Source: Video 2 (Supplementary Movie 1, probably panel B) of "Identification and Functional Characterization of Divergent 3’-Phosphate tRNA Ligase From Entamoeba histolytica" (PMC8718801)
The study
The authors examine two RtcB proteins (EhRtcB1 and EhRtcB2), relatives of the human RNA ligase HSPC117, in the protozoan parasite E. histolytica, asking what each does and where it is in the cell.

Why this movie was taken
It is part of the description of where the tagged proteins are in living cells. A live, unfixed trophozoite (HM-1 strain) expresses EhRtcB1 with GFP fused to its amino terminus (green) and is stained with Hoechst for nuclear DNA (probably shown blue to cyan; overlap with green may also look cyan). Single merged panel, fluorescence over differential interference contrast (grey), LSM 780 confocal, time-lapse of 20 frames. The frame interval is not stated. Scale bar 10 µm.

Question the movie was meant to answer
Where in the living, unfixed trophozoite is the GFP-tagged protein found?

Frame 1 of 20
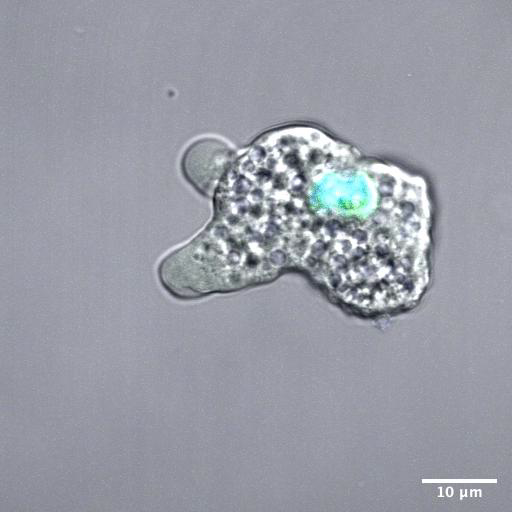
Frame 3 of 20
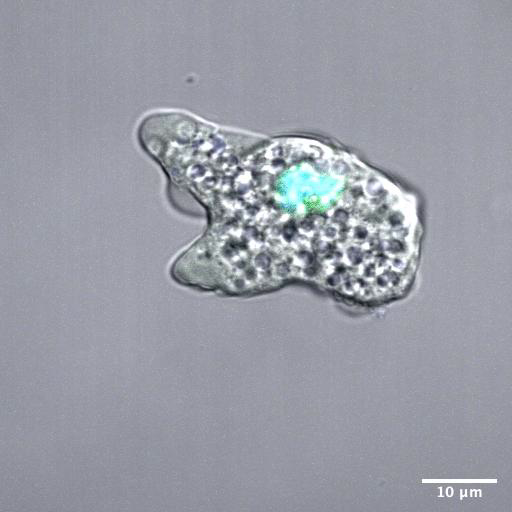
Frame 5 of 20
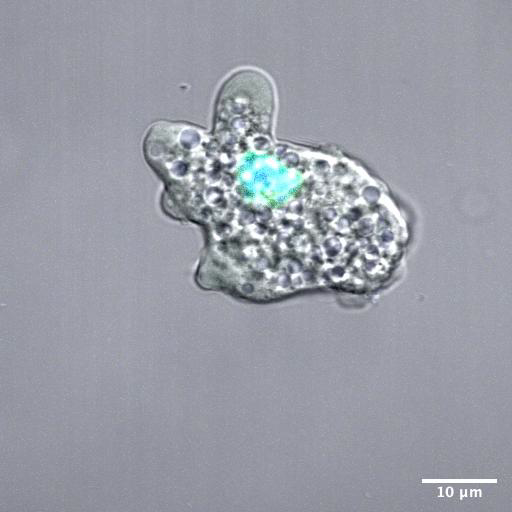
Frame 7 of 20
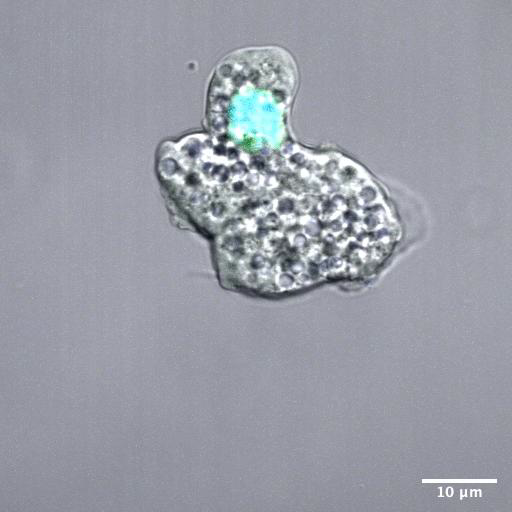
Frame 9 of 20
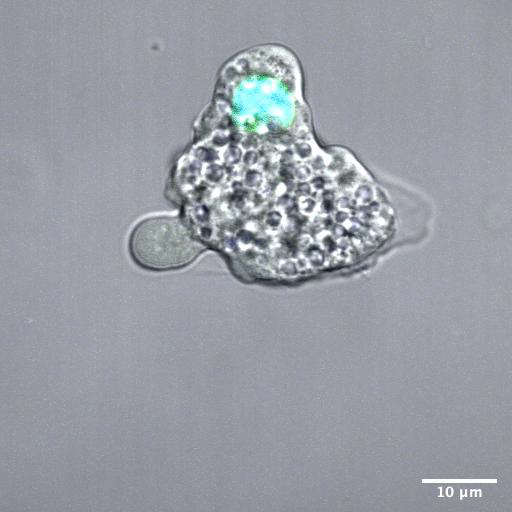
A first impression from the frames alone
One Hoechst-poor, GFP-holding sector travels about 270 degrees round the nucleus in one net sense. Seen: the sector faces the cell interior in frames 1-10, the new flank bleb in frames 14-16, the pseudopod tip in frame 18 and the side bleb in frames 19-20. Most of the turn comes late. It trails the nucleus in frames 6-9 and leads in frames 16-20, so a fixed scan lag cannot explain it. Established: nucleoli in this species can be peripheral or polar. Inference: a fixed nucleolus-like or perinuclear compartment on a nucleus turned by shear in the endoplasm, or a compartment moving round a non-turning nucleus. If nucleolar, it would show that the tagged ligase reaches an RNA-processing compartment poor in DNA.

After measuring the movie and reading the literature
DNA-poor nuclear sector shifts around a crawling amoeba's nucleus
In one crawling amoeba (1 nucleus, 1 movie), a patch at the nuclear edge that carries the tagged protein but little DNA dye moves about 250 degrees round the edge in one net direction, mostly in the last seven frames, although the movie cannot show whether the nucleus itself turned.

First, what is missing. Whole-nucleus rotation needs a second landmark that turns with the patch. I looked for one and it did not support rotation. A nucleolar claim needs a marker, and excluding a depth effect needs stacks; neither exists. Everything below rests on 1 nucleus in 1 movie.

In that nucleus, filled by a GFP-tagged tRNA ligase, a DNA-poor edge does travel in projection. Green minus blue round the rim gives one continuous track in 20 of 20 frames, from lower right, under the nucleus, up its left side and over the top, net -250 degrees; other settings give 238-279. About 55 degrees fall in the first ten frames and 144-178 after frame 14. Hoechst in the sector is 13-54% of the rim median in 19 of 20 frames; green is ordinary. So 'GFP-holding' is right, 'GFP-enriched' would be wrong.

Scan delay needed care, because in the last five frames a simulated delay predicts nearly the observed angles. Measured on the rim away from the patch, the delay is about zero, also in frames 17-20, and added delays are recovered. Delay is therefore out.

A depth effect is not. The optical section loses 40% of its area just before the fast turn, and in Video_1 a green nucleus lacks blue for many frames before regaining it.

What turns is unknown. With the patch masked, the outline matches best without rotation; textures weakly favour half the rotation, and full rotation does no better than none over three frames. Granules and compression make this test weak. The late patch direction swings with the nuclear heading, from which I infer, without test, coupling to the endoplasm entering new pseudopods.

The large turn repeats in 0 of 1 measurable nuclei in Video_1; that nucleus has a green-only side drifting about 80 degrees at poor resolution. The source's Fig 4B shows a static one-sided lobe with GFP and little Hoechst in its 1 enlarged live cell, without comment. Its 1 enlarged fixed cell, Fig 5B, shows none. The retrieved text reports nuclear localisation only.

The nearest known result is fixed-cell nucleolar staining at the nuclear periphery or poles of this species (PMC4712492). What remains new is the change of angle with time in one live nucleus. The movement of an apparent sector is seen; rotation, flow and nucleolar identity are inference. Separate-channel stacks with fibrillarin and an envelope landmark would decide.

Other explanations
1. The sector moves round, or is re-formed in, a nucleus that does not turn: about 30%. For: outline best unrotated and full texture rotation unsupported (28). Against: smooth track in frames 9-14 while the nucleus is nearly still (19), which gives little cause for re-forming.
2. Axial offset or thickness effect (blue and green sample slightly different depths of a tilting nucleus): about 22%. For: single plane; area falls 40% before the fast turn (9); in Video_1 a green nucleus has almost no blue in frames 1-14, then gains it (29). Against: green keeps its level in the sector (19). Not testable without stacks.
3. Lateral scan lag: about 1%. For: in frames 16-20 a simulated lag gives nearly the observed angles, and a 0.15-frame lag gives deficits up to 72% (36). Against: it puts the patch on the wrong side in frames 1-9, gives only 1-10% deficit in frames 10-15 (36), and the measured lag is about zero, including frames 17-20, in a test that recovers added lags (37).
4. GFP fragments, vacuoles or compression: about 2%. Against: one coherent track.

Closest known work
Nearest, PMC4712492 (opened at passages, 21): in fixed E. histolytica, fibrillarin and nucleolin lie at the nuclear periphery (50 of 100 cells) or at one or both poles (text and legend disagree on which is 35 and which 15). Same: a one-sided marginal compartment is expected. Differs: fixed, marker-based, no movement, no RtcB. Left as new: only the change of angle over time, in 1 live nucleus.
PMC6406644 (opened at passages, 35): Dictyostelium nucleoli are two to four patches attached to the inner nuclear envelope. Differs: organism, number, no orbit in the passages read.
PMC9179490 (opened at passages, 22, 34): in turning Dictyostelium the centrosome repositions round the nucleus within seconds while the nucleus keeps its place in the cell. Differs: extranuclear and microtubule-linked; Entamoeba is reported to lack extranuclear microtubules (PMC5986921, not opened, search opening only, 17).
PMC10217974 (word search only, 32): live E. histolytica motility, no nuclear rotation passage.
PMC8718801 (source, opened at passages and figures): static Fig 4B only.

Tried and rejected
Scan lag: rejected (19, 36, and directly with a recovered control, 37). Repeated frames: rejected (36). Hoechst bleed into green: many Hoechst nuclei in the other movies are blue, not cyan (12-14). GFP enrichment: rejected (19). Second landmark by outline and texture (28): did not support rotation; frame-to-frame shifts erratic (green -140, blue -25, outline +205 deg, against -245 for green minus blue), no positive control, low power. Video_4 as Hoechst-only control (20): not usable, highlights break the mask. Video_1 second nucleus (29): too little blue. Ten searches of open PMC titles and abstracts found no report of live nuclear turning in Entamoeba.

